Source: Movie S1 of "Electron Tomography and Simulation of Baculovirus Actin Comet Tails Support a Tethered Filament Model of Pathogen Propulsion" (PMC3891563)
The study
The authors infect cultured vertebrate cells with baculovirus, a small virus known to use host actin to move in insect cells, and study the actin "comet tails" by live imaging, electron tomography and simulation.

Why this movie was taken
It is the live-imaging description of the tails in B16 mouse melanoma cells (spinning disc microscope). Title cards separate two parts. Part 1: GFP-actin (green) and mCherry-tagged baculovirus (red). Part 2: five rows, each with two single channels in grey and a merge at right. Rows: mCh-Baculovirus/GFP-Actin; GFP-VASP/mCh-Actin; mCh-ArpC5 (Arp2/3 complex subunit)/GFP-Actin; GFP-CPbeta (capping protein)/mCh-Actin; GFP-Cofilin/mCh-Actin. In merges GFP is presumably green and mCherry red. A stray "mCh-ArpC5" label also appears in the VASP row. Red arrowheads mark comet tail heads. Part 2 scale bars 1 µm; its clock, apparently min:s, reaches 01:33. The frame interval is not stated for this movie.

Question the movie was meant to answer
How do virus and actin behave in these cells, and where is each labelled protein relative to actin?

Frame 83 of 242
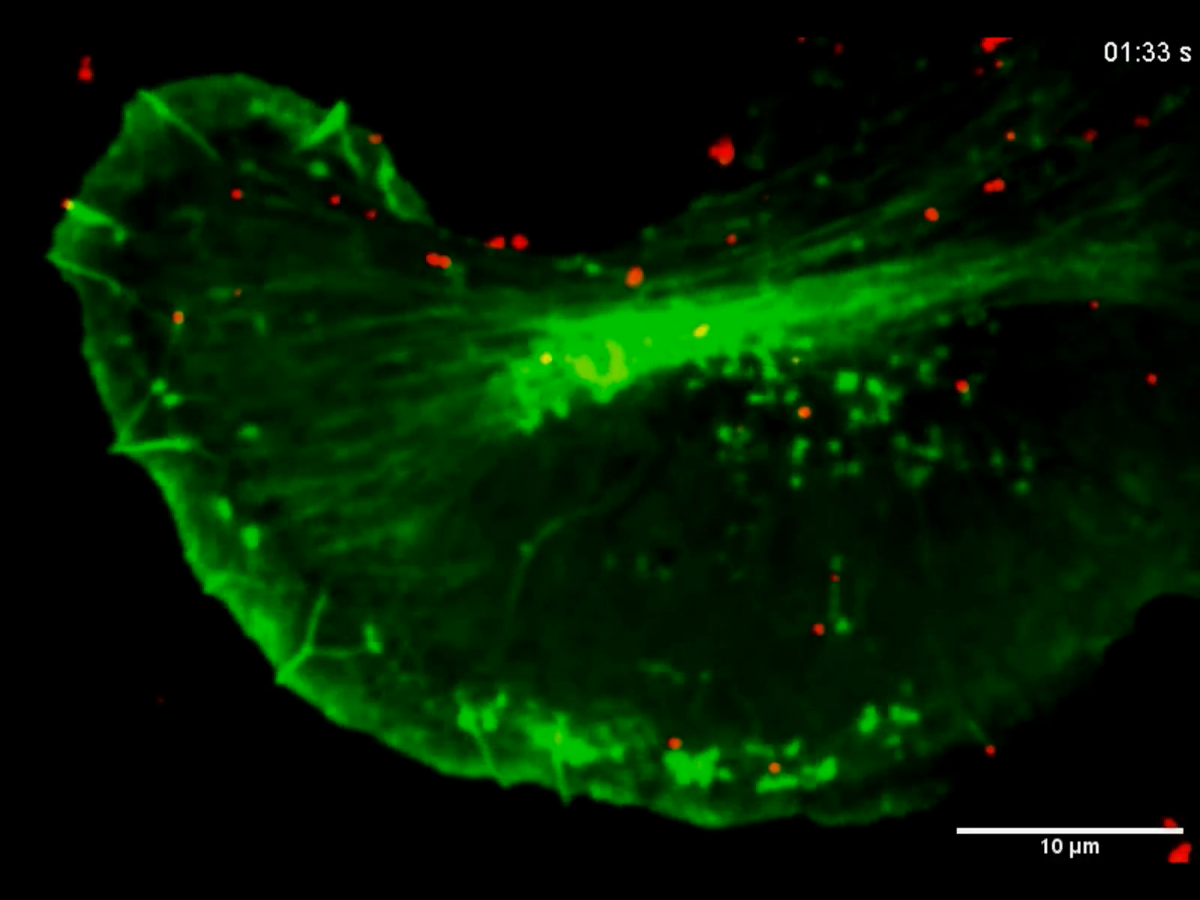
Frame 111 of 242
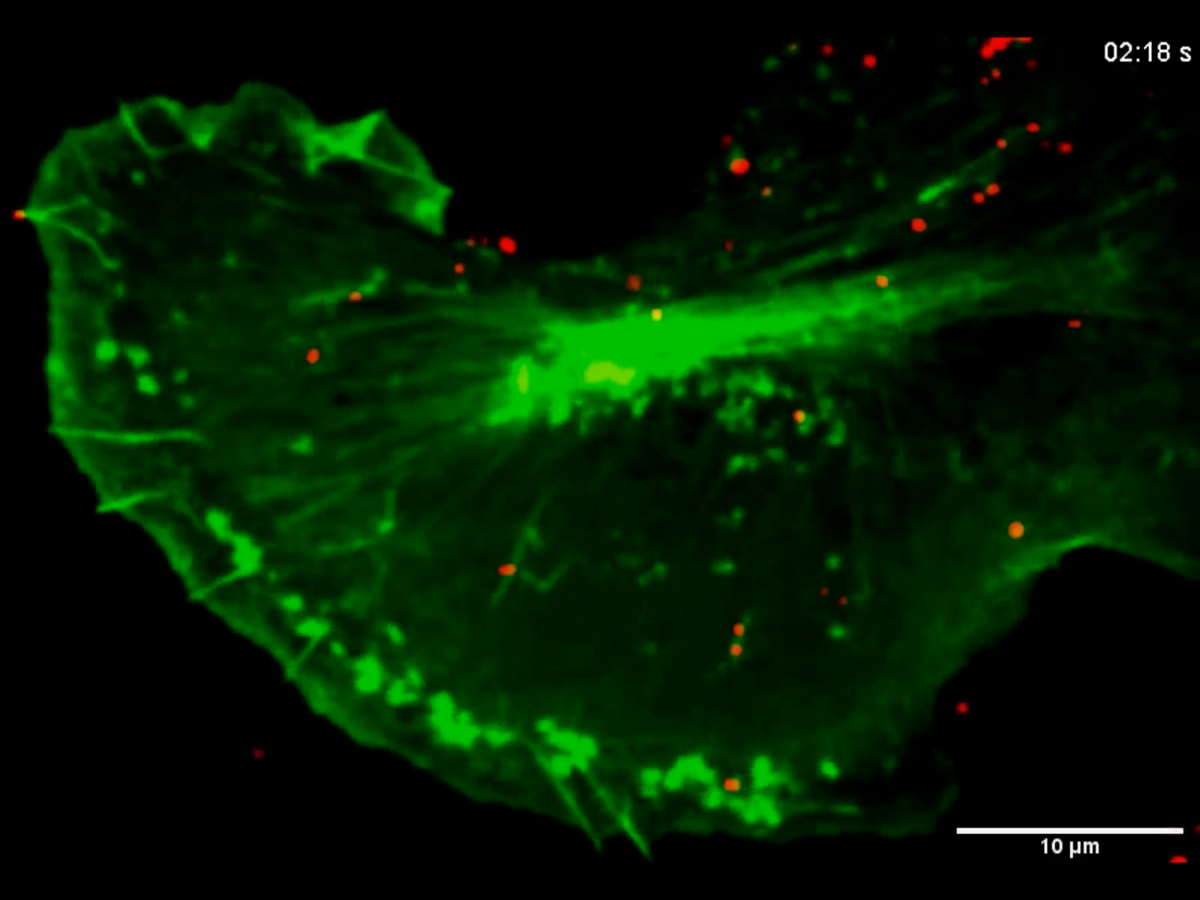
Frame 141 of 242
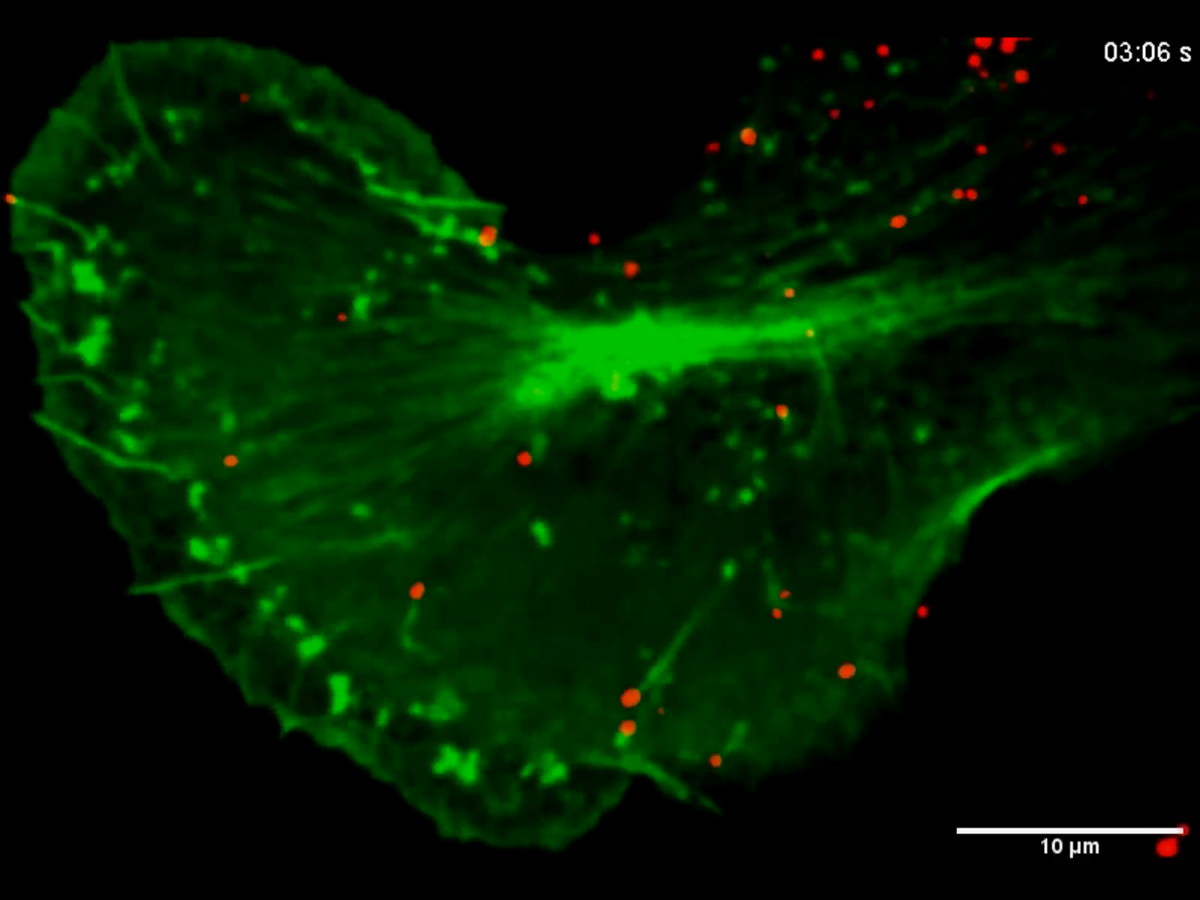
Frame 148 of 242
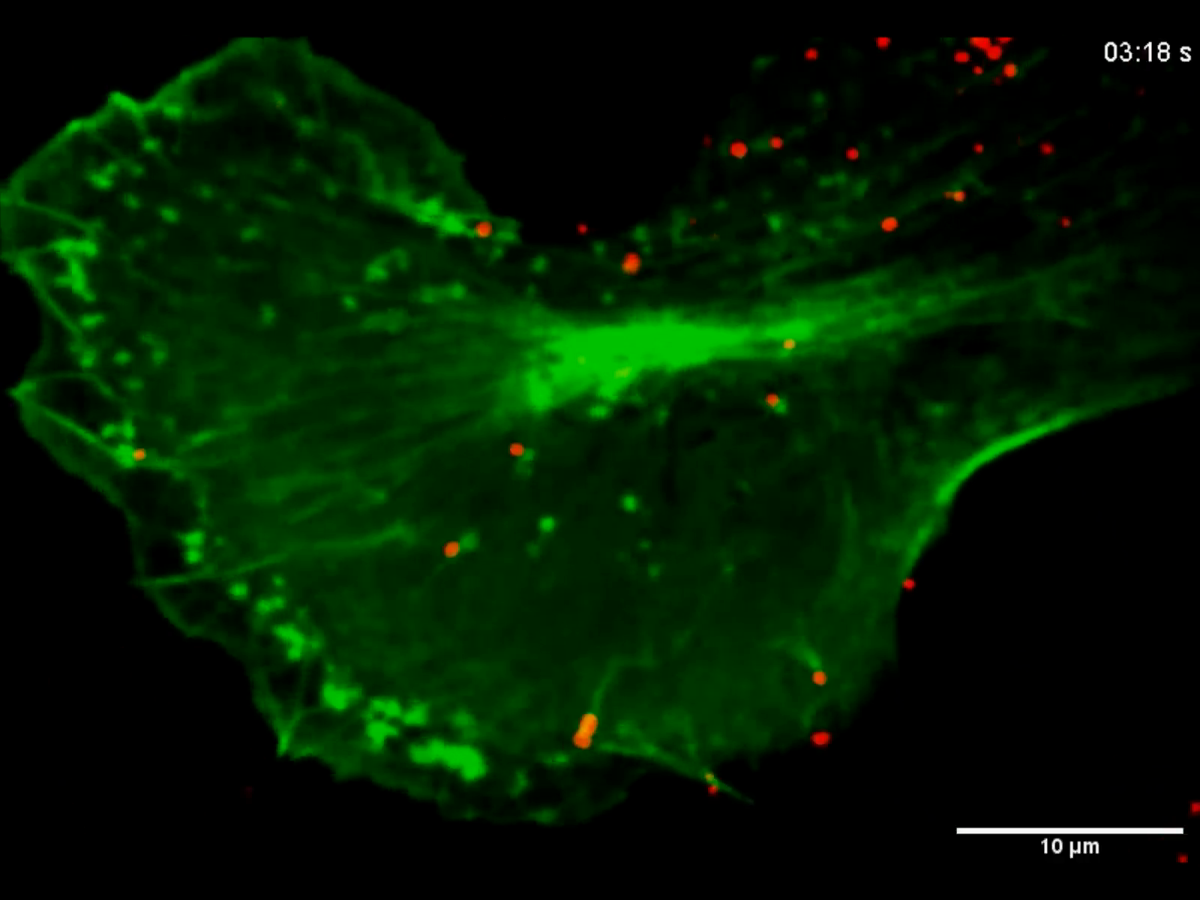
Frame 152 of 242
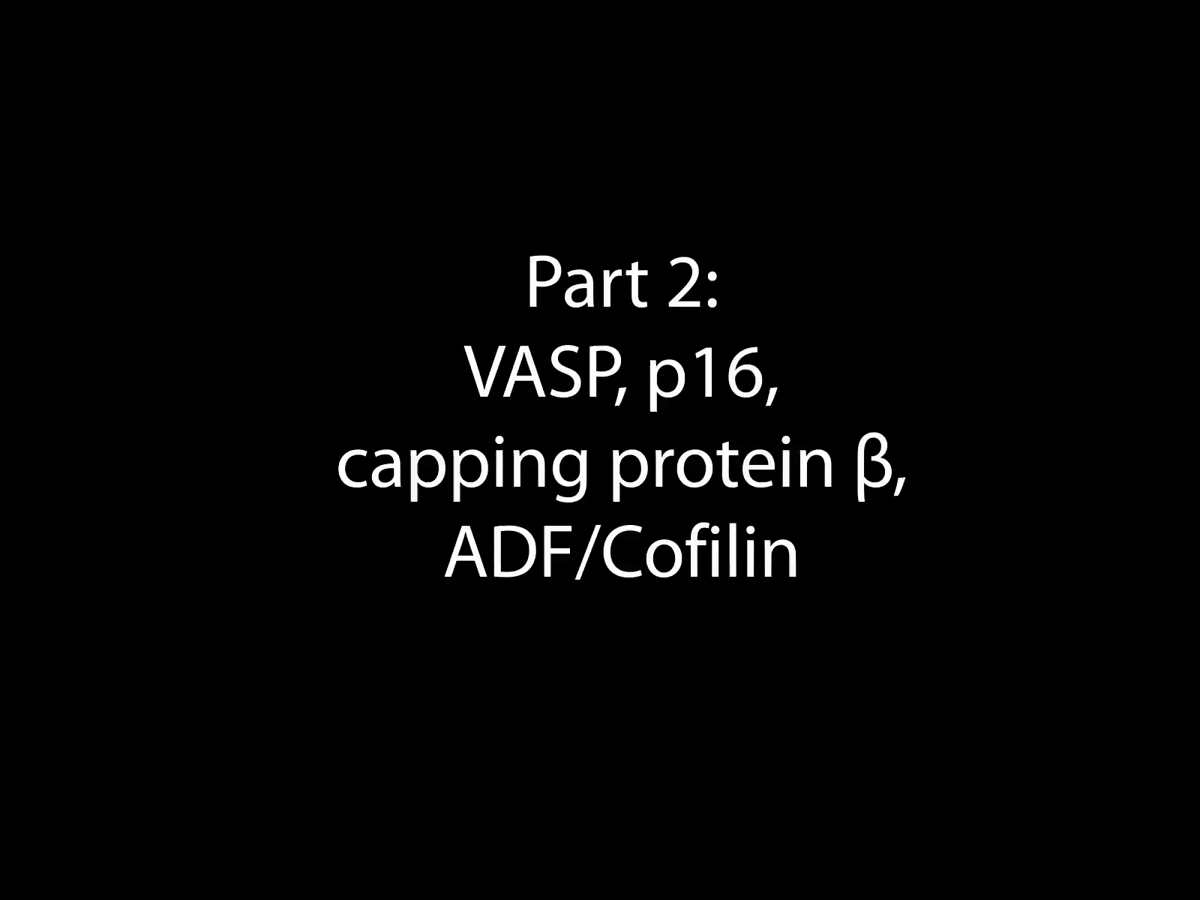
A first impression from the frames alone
Baculovirus parks at a spike tip for more than a minute and rides outward with it. Frames: a virus that came from the cytoplasm reaches a spike tip by 72 s; a spot remains there through about 192 s and by about 147 s sits on a thin projection slightly beyond the rim. Background describes comet tails, not filopodium-like projections. Inference: the virus is held at the membrane and may lengthen or stabilise the protrusion, a possible route for spread to neighbours as known for Listeria and vaccinia. Alternatively it is stuck in an ordinary filopodium. Identity is likely but not continuous in the sampled frames.

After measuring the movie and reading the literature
One virus sits on a cell-edge spike tip
One baculovirus particle in one mouse cell entered two neighbouring edge spikes, left the first, and stayed for almost two minutes at the tip of the second, but a spike without a virus stuck out just as far, so nothing shows that the virus lengthens or steadies the spike.

What is missing comes first. No membrane label, no co-culture and no set of spikes with and without virus exist in this material, so holding at the membrane, stabilisation and spread to neighbours are untested. The one virus-free spike I could compare speaks against lengthening. Everything below is one particle in one cell.

The first reader's observation holds, with better identity than they had. One red spot can be followed at every 3 s step. It enters the lower of two edge spikes, stops about 0.7 µm short of its tip, slips back, leaves with a curved actin tail, and enters the upper spike. It reaches that tip at 72 s. It is detected in 40 consecutive samples to 189 s; in 38 of them, to 183 s, it is at the spike tip. So of two spike entries, one ended in departure and one in a long stay. The fast runs, about 32 µm/min, fit the speeds that the paper gives for tails.

The outward ride is largely shared with the edge. From 72 to 141 s the virus moved out 2.4 µm, while the rim moved about 2 µm above the spike and about 1.1 µm below it. From 141 to 165 s a thin actin thread carried the virus up to 1.44 µm from the rim. The rim fell back about 0.9 µm above the spike but advanced below it, and the virus moved 0.4 µm outward. Edge retreat therefore explains much of the projection, not certainly all. The gap closed by 183 s. The spot at 195 s is too dim to be sure of.

The virus did not build the spike, which was there for over a minute before it came. One virus-free spike on the lower edge reached 2.17 µm and stood for about 45 s, although several automatic readings of it were low. In favour of a virus effect, virus-free spikes on the left edge projected less, about 0.25-0.57 µm, and actin behind the virus brightened by eye. But the neighbouring spike also fused into this one, which bundles do without virus.

I opened the source paper's live-imaging figures (1, S1, S2) and found no mention of virus on edge spikes. The remaining figures, tomograms or simulation by caption, are unopened. The likely nearest paper, Ohkawa 2010, could not be opened; from memory it reports nucleocapsids in surface-spike tips in insect cells. What is left is a single clear track in a non-host mouse cell: out of one spike and onto the tip of the next. A count of arrivals at spikes and at plain edge, with a membrane label, would decide whether it matters.

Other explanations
(1) The virus lengthens or stabilises the spike: about 20%, untested with counts. FOR: on the left edge its projection (1.44 µm) exceeded those of virus-free spikes (about 0.25-0.57 µm); it moved further than the rim below it; actin behind it brightened at about 81-99 s (by eye). AGAINST: 1 virus-free spike reached 2.17 µm and stood about 45 s; the neighbouring spike fused into the virus spike at about 123-144 s, and fusion alone can affect growth (PMC7296148).
(2) Extracellular particle caught on the spike: about 4%. AGAINST: tracked from inside with a tail. Exit or budding after arrival is not excluded.
(3) Two particles swapped between samples: about 4%; no second spot nearby until 192-195 s.
(4) Time or colour offset between channels: may explain gaps of 0.1-0.2 µm, not 1.44 µm on a slow spot.
(5) Transfer to a neighbour: untested, no contact seen.

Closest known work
Nearest OPENED: PMC7296148: actin bundles in fibroblast lamellipodia drift, collide and zip from the tips. Same: two spikes merging at their tips. Differs: no virus.
PMC10100760 (opened): baculovirus Arif-1 changes B16-F1 ruffles and filopodia; control cells have microspikes, some becoming filopodia. Differs: passages read show no virus at a tip.
PMC5420409 (opened): single baculoviruses on actin tails towards the nucleus; nothing matched on filopodia or spikes.
Probably nearest of all but NOT openable: PMC2930276 (Ohkawa 2010), 'Actin-based motility drives baculovirus transit to the nucleus and cell surface' (title from reference lists). From memory only: nucleocapsids gather in tips of actin-rich surface spikes in insect cells after early gene expression.
Abstract openings only: PMC11865517 (filopodia-like protrusions), PMC3728924 (bacterial protrusions).
Left as new: one particle followed into and out of one pre-existing spike and onto the tip of the next, in a non-host mouse cell.

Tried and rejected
Automatic linking of all red spots to count edge stays: long stays other than the target lie mostly near the second cell, where the mask is unreliable, so no n of N arrivals was drawn. A first run of that script gave no output. The spike measure also marks in-cell patches after 72 s; these were ignored. A check drops in 4-5 of 16 samples for the virus-free spike, listed above. GFP brightening after arrival was judged by eye only. My first report said the virus was at the lower spike's tip; the positions put it about 0.7 µm short. It also gave rim advance from one row only; three more rows are now listed.

